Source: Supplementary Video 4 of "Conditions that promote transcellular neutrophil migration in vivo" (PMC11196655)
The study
Leukocytes can cross endothelium through the junctions between cells (paracellular) or through the body of a cell (transcellular). The authors use 3D intravital confocal microscopy in anaesthetised mice to compare these routes in venules of the omentum and the cremaster muscle, in wild-type mice and in mice whose VE-cadherin is replaced by a VE-cadherin-α-catenin fusion.

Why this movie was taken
It is a zoom into a short segment of an omental vessel, cut from a 20 min overview of a wild-type mouse about 3 h after intraperitoneal injection of 50 ng IL-1β. Red: injected anti-PECAM-1 (CD31) antibody, marking endothelial junctions. Green: neutrophils carrying LysM-eGFP. The white arrowhead marks a site chosen by the authors. Single panel; images were taken 30 s apart and the excerpt covers about 8 min, with the printed clock running from 0:08:33 to 0:16:19. Scale bar 15 µm. The file has more distinct frames than that interval implies; the reason is not stated.

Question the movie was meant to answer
Do neutrophils at the marked site cross the vessel wall, where relative to the PECAM-1-labelled junctions, and does the junction staining change there?

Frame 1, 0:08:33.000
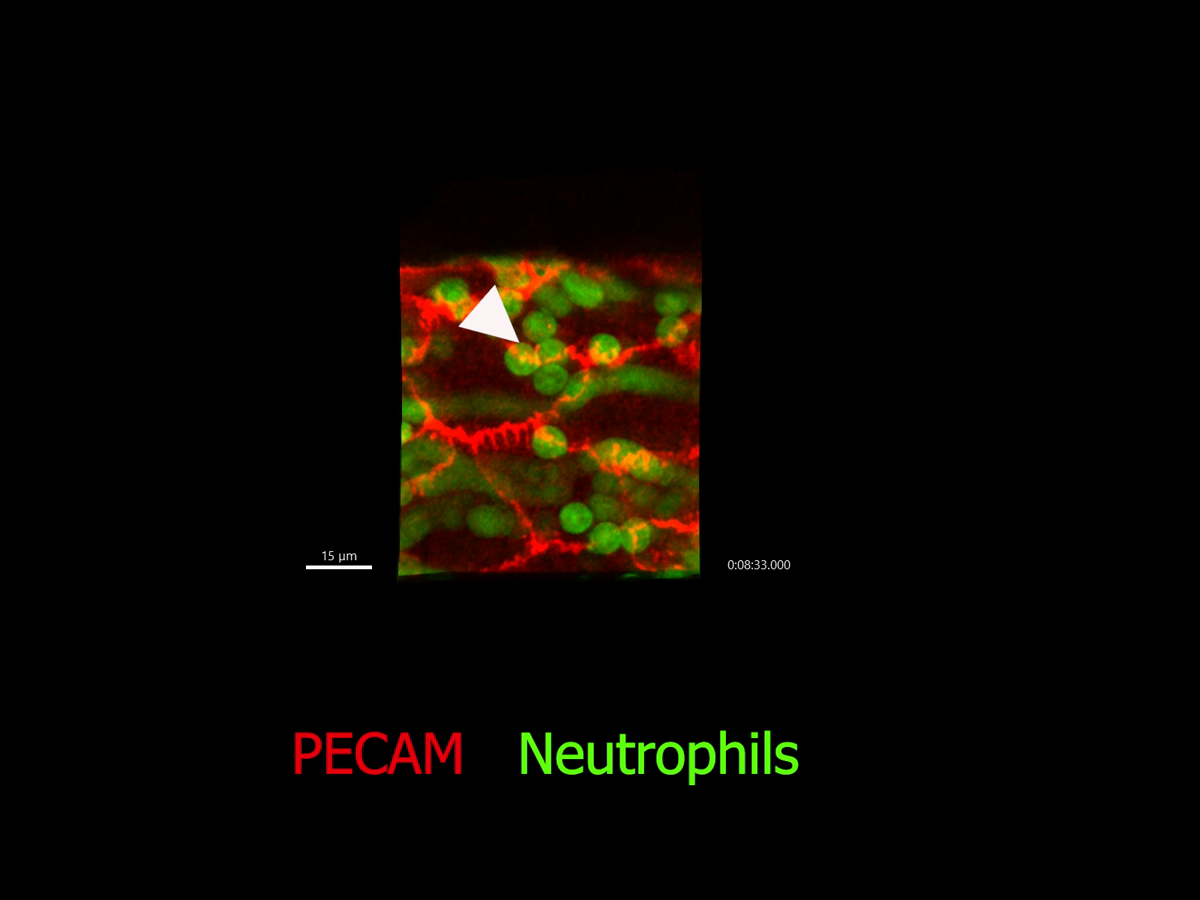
This is the wall of an omental venule about 3 h after IL-1β, which is known to make endothelium display selectins, ICAM-1 and chemokines that capture neutrophils and hold them through their integrins. Endothelial cells form a thin sheet sealed by VE-cadherin, linked through catenins to actin, while PECAM-1 gathers at the same borders and also helps leukocytes cross. A neutrophil can part two cells at a border, or open a channel through one cell's body; either way, the wall should then reseal. The movie asks which route is used at the marked site.

The vessel is already strongly inflamed: many LysM-eGFP neutrophils occupy this short segment. Most are rounded, about 7–8 µm across, and many sit on or beside PECAM-1-labelled borders, whereas a few fainter, stretched cells probably lie at another depth, perhaps already outside the endothelium. The borders are still mostly continuous, and one has comb-like teeth, which may reflect overlapping cell edges or tension on the junction. At the arrowhead, neutrophils cluster along a border, and PECAM-1 signal overlies two of them. No clear PECAM-1-lined pore is visible, and because overlap in this view could simply be cells stacked in depth, neither crossing nor its route is established yet.

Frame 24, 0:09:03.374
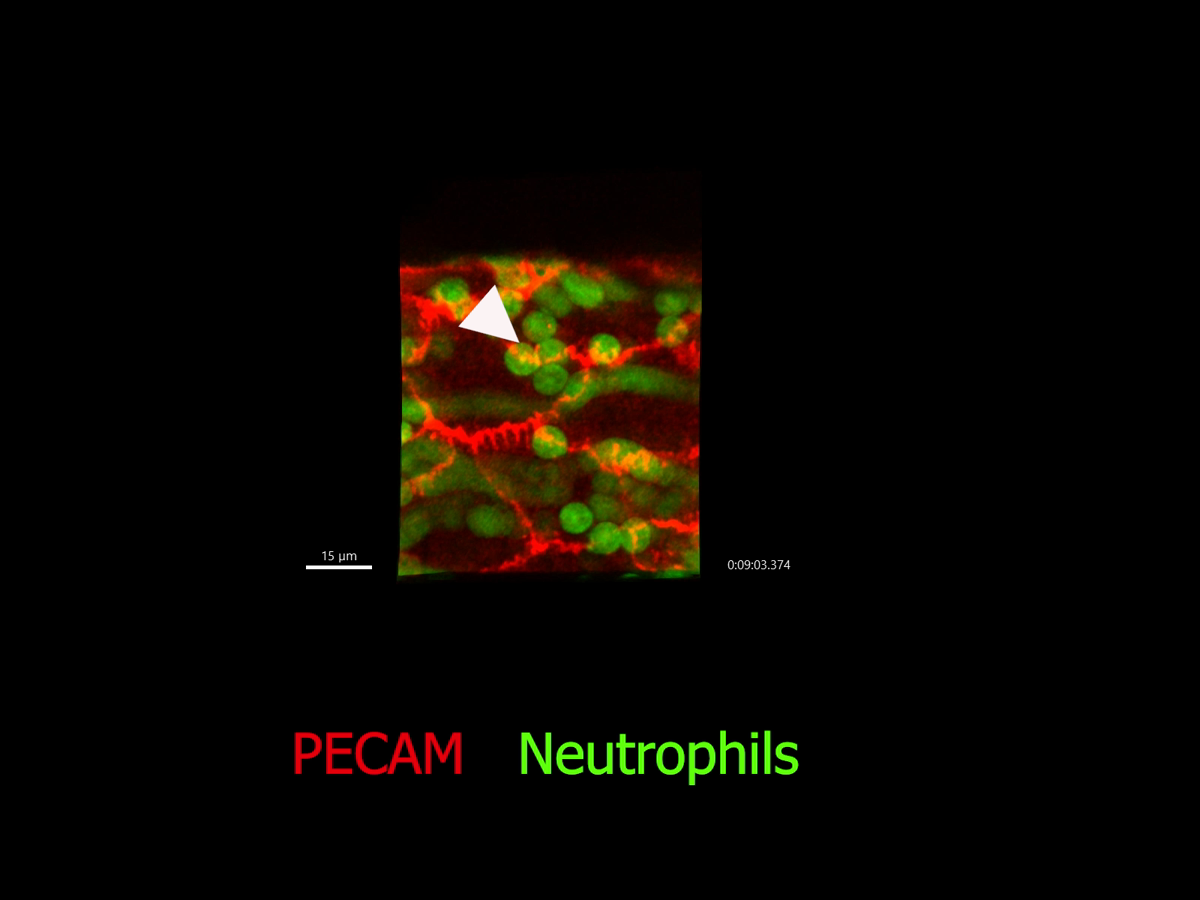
The neutrophils and the endothelial borders show no visible change over these 30 s: the cells at the arrowhead keep their round outlines and positions, PECAM-1 still overlies the same two, and the toothed border elsewhere is unaltered. Firm integrin-mediated arrest could hold neutrophils in place this long, but crawling or crossing neutrophils usually change shape within tens of seconds, and here even the stretched cells look the same. Since stacks were taken 30 s apart, the movie is probably still showing the same stack while its clock advances, so this stillness is weak evidence for stable adhesion. It neither supports nor excludes crossing at the marked site, and the route remains open.

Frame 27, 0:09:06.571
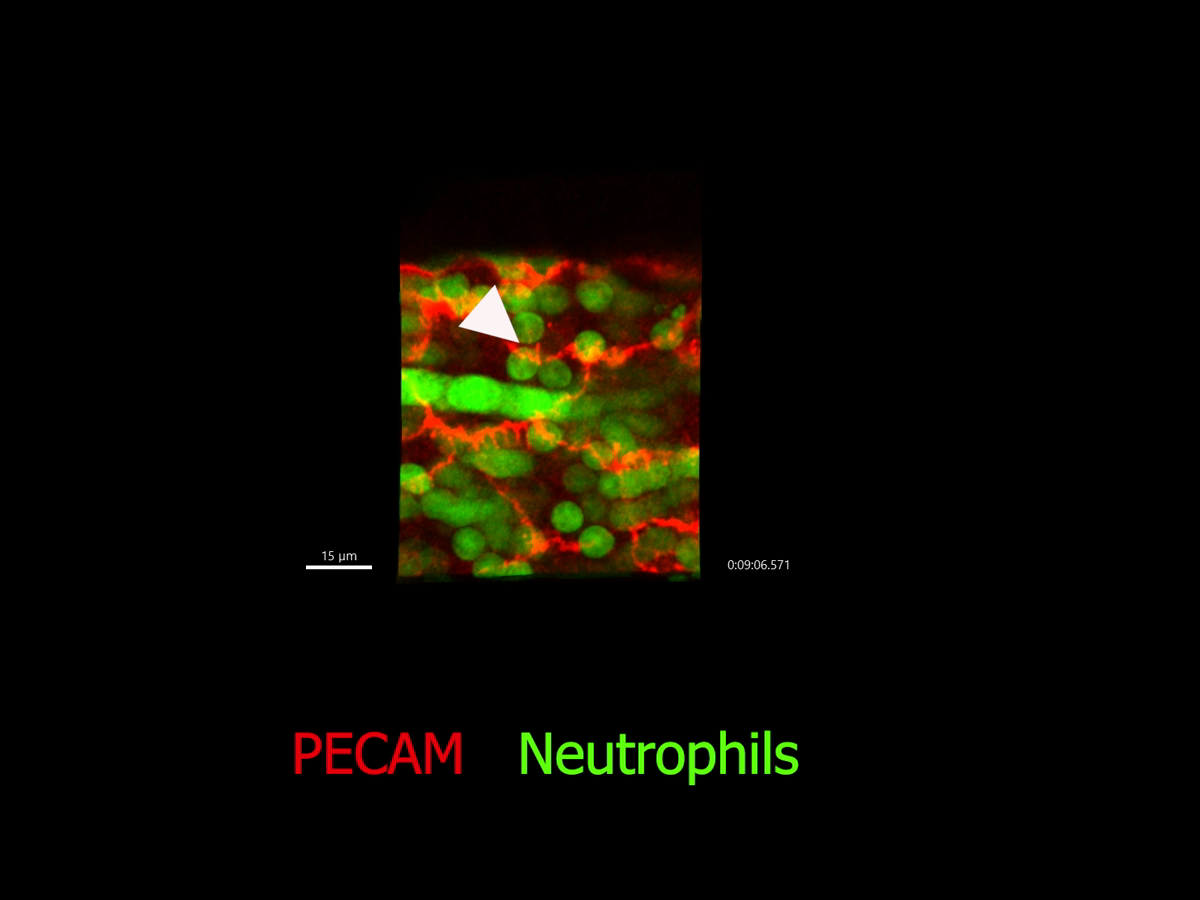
Two neutrophil populations now separate: some cells hold on to the endothelium while others are carried or crawl along the vessel. The round cell at the end of the toothed border shifts only about 1–2 µm, consistent with integrin-mediated arrest, while the one at the junction corner beside the marked site lies about 3–4 µm away, as crawling would give if it is the same cell. Several stretched cells have vanished or been replaced, and an intense, beaded streak now lies along the vessel axis. It is probably one or a few neutrophils smeared by moving during the stack, although a tight train of cells is possible. This makes my earlier suggestion that the stretched cells were already outside less likely.

At the arrowhead, one of the two PECAM-1-overlain neutrophils is no longer in place; it may have shifted or detached. The other remains against the border, its upper part still overlain by PECAM-1. The staining shows small irregularities but no clear closed ring, so crossing remains unproven. The stack was evidently just refreshed, so these changes probably span about 30 s, not the 3 s on the clock.

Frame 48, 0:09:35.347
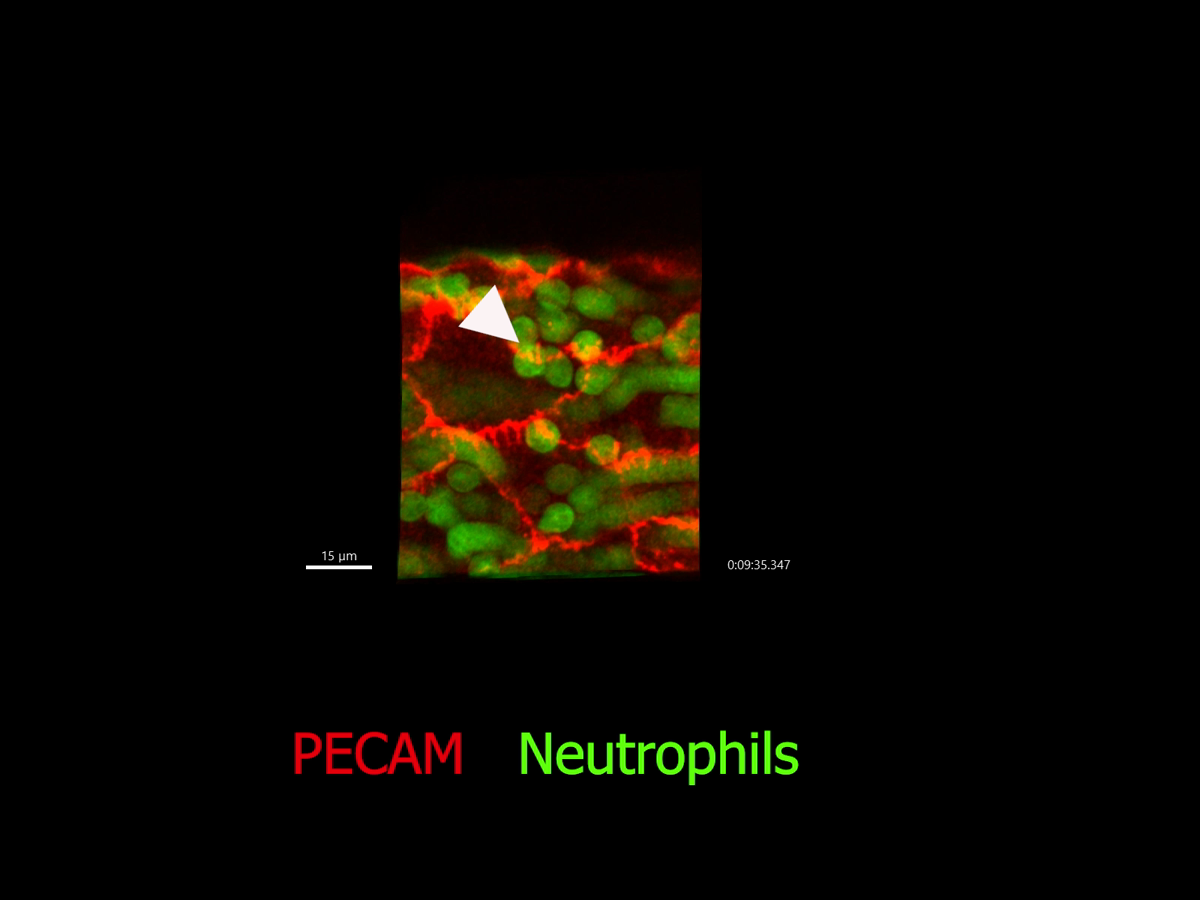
Neutrophils are gathering at the marked border while others keep streaming past. The PECAM-1-overlain cell at the arrowhead has moved only about 1–2 µm, and its neighbour now looks longer and tilted toward the border, which may be the start of polarising or simply being squeezed. At least two more neutrophils have appeared just beyond the border and another near the junction corner, so the cluster is denser. Local chemokine and ICAM-1 could favour such a spot, but crowding and slowed flow could too.

The intense axial streak is gone. Nearly 40 µm of signal cleared within about one stack interval, too fast for crawling (typically around 10 µm/min), so those cells were probably carried or rolling in the lumen. Some round cells deeper in the segment also left, so roundness alone does not show firm arrest.

PECAM-1 forms short prongs and arcs over the marked cells but no convincing closed pore. Contact at the junction is plausible; crossing is still unproven.

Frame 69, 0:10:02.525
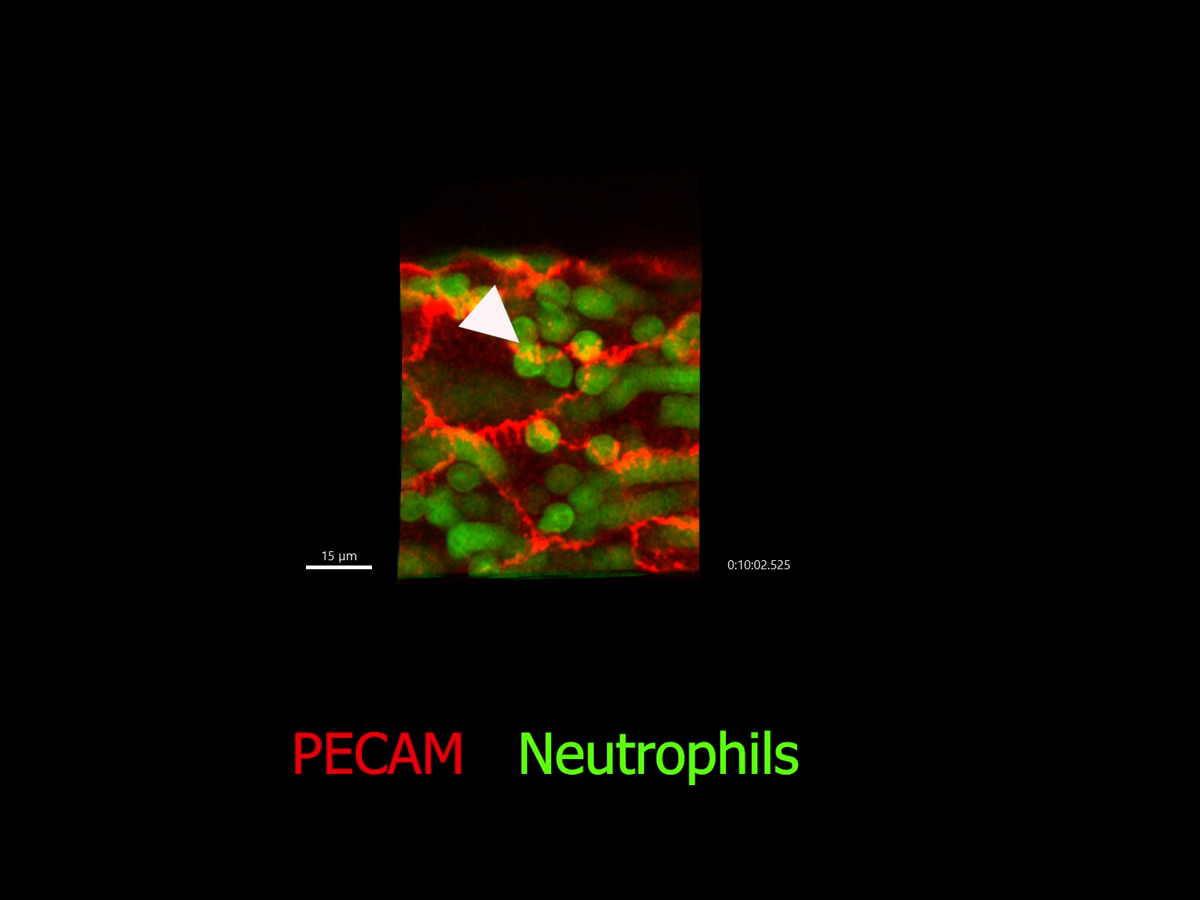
Neither the neutrophils nor the endothelial borders visibly change over these 27 s. The cell at the arrowhead still lies under its PECAM-1 prongs, its tilted neighbour is no longer or flatter than before, and no pore has opened. Even the blurred, elongated cells along the vessel axis, the kind that earlier cleared within one stack interval, stay exactly in place. Carried or rolling cells would not all stop together, so the movie is almost certainly holding one stack while its clock runs on.

The stillness therefore says nothing about how firmly these neutrophils adhere or whether the junction is stable. The neighbour's tilt still rests on a single time point, so polarisation toward the border remains a guess. Neutrophils are still clustered at a PECAM-1-labelled border, which would suit a junctional route, but neither passage through the wall nor its route is shown.

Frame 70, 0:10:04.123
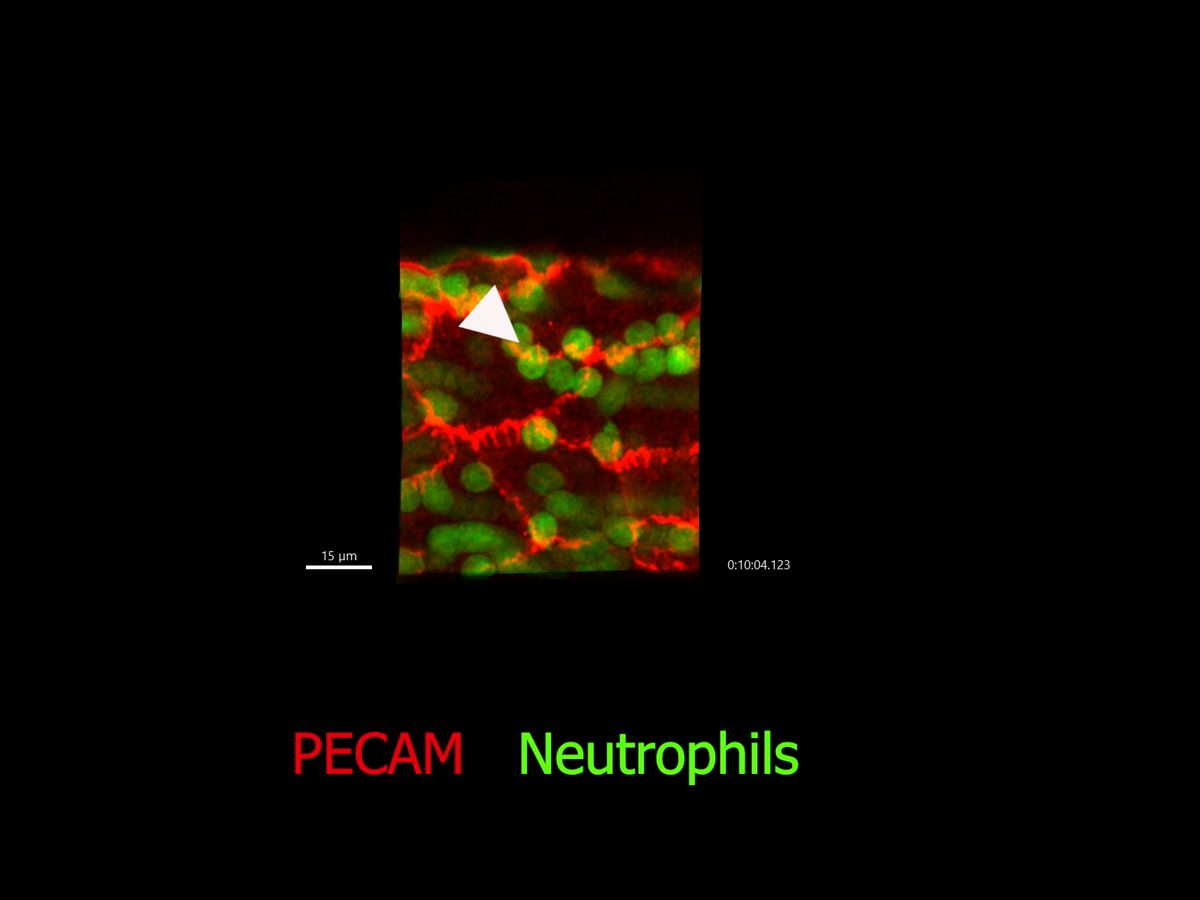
The venule wall keeps exchanging its loosely held neutrophils while those on the endothelial borders largely stay. With the stack refreshed (so probably about 30 s on), the long blurred cells along the vessel axis and the group just beyond the marked border have mostly gone, so the denser cluster I noted there was largely transient. Meanwhile, round neutrophils now line the continuation of that border. Firm integrin-mediated arrest probably holds some of them, although crowding could too.

At the arrowhead, the PECAM-1-overlain neutrophil has shifted only about 1 µm and still lies under short prongs. Its tilted neighbour has rounded up, which weakens my guess that it was polarising. Elsewhere, a neutrophil now sits on a junction corner about 4 µm away from where a similar cell was, compatible with crawling, and one on another border bears a small bump, possibly a protrusion or an overlapping cell. PECAM-1 still shows no clear pore, so crossing remains unproven.

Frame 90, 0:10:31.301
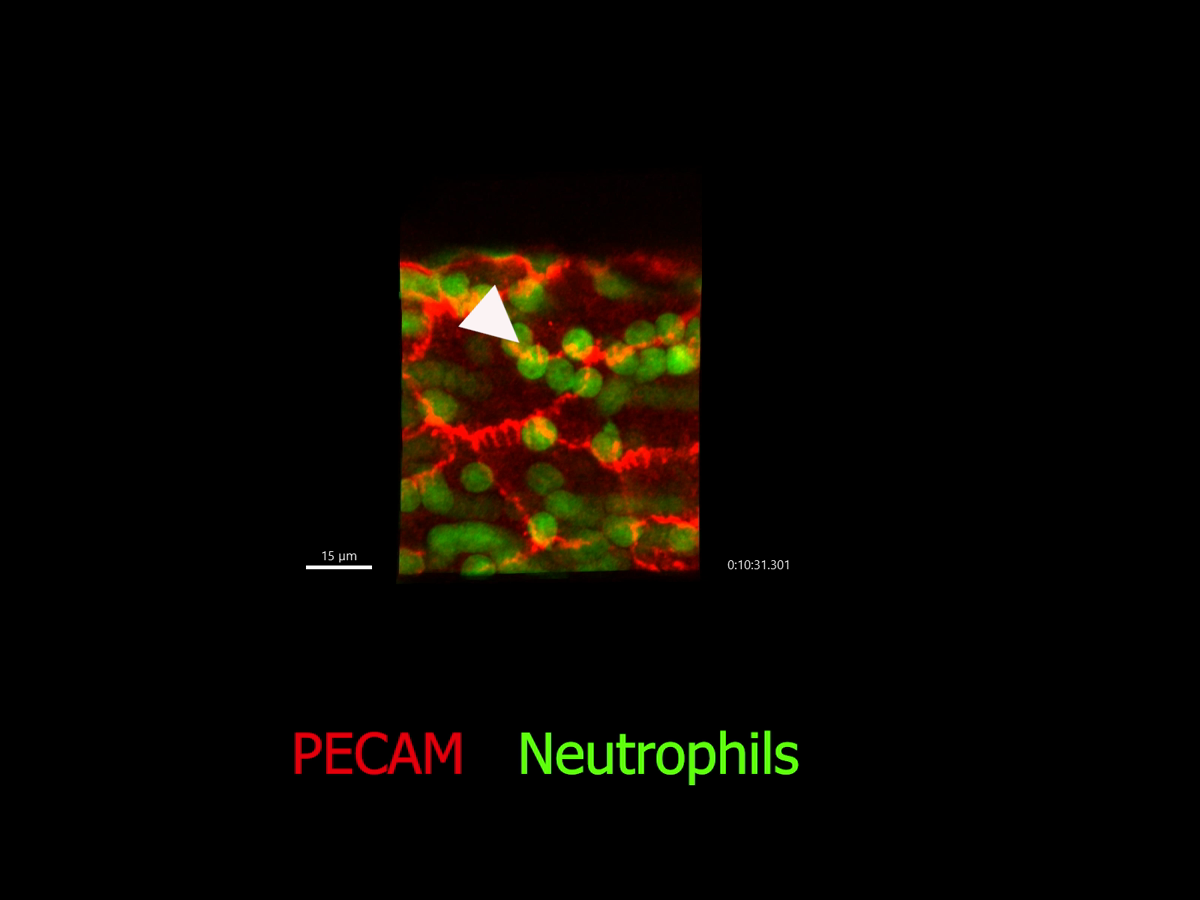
Neither the neutrophils nor the PECAM-1-labelled borders visibly change over these 27 s: the cell at the arrowhead keeps its position under the short prongs, its neighbour stays round, and no pore opens. The faint, blurred cells along the vessel axis are just as fixed, although similar ones were replaced at the last refresh, so this is almost certainly the same stack held while the clock runs.

The interval therefore adds no time for judging adhesion, crawling or junction opening. The small bump on the neutrophil beside the second toothed border also persists unchanged, but in a held stack that cannot separate a protrusion, which would be expected to extend or retract within tens of seconds, from an overlapping cell. Neutrophils are still concentrated along endothelial borders, where a junctional route would be possible, but contact there is not passage, and both crossing and its route remain unproven.

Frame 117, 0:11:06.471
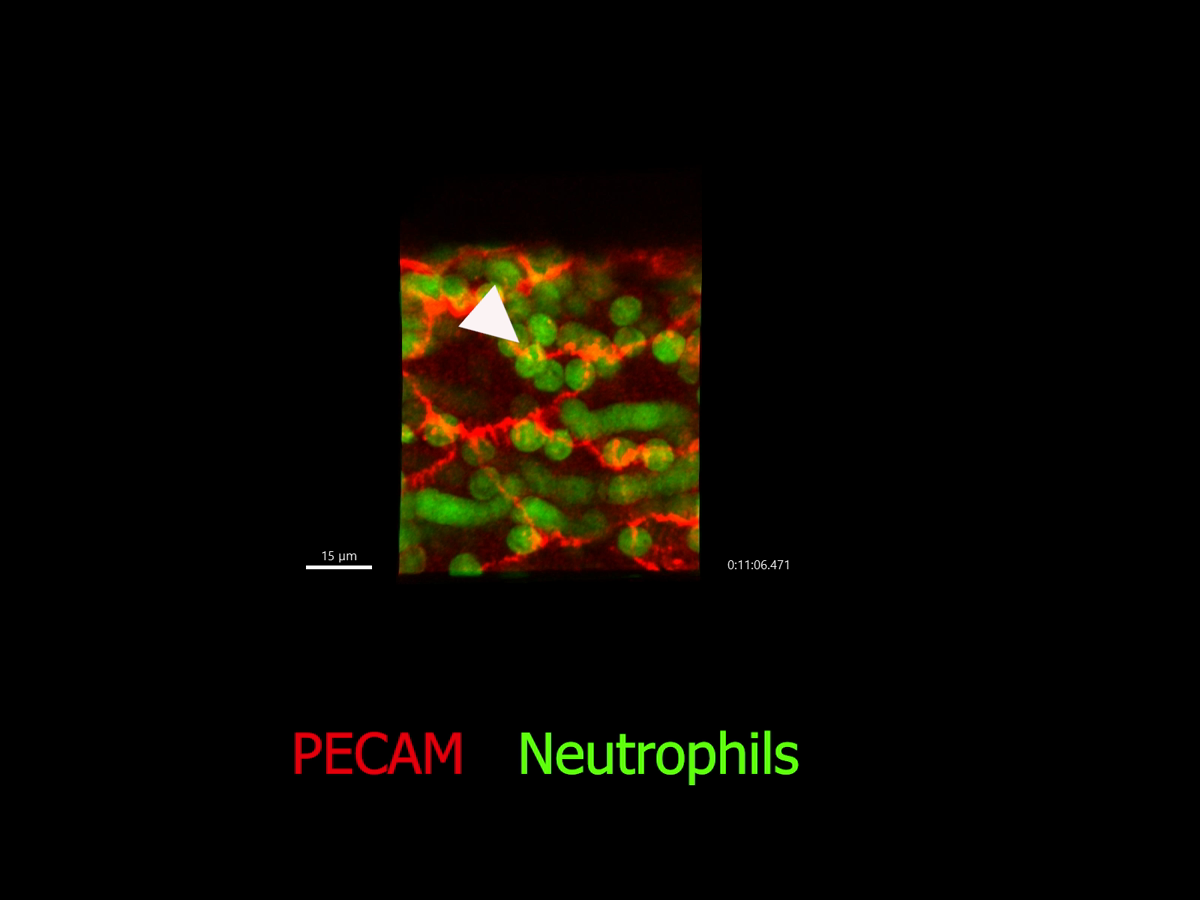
The endothelial border under the marked neutrophil has begun to part, while other neutrophils keep passing through the lumen. Across two stack refreshes (probably about a minute), a narrow gap about 2 µm wide appears between two PECAM-1 prongs that were already there, in the first new stack (about 10:35), and is still there in the second. Neutrophil signal fills it, and the cell has stayed within about 1 µm, consistent with firm arrest before crossing. Because the gap lies on the course of the border itself, parting of the junction is the better guess, but it is still too narrow to show that the endothelial sheet is open, and no cell has visibly passed through.

Elsewhere, several long axial streaks were brought in and replaced. Some had scalloped edges, as expected if one cell moved steadily between optical slices, so these are probably slowly carried or rolling neutrophils rather than truly elongated cells. Round cells also come and go along the toothed border, but a pair remains at its end. The bump on the neutrophil at the second toothed border is gone, though retraction cannot be told from an overlapping cell leaving.

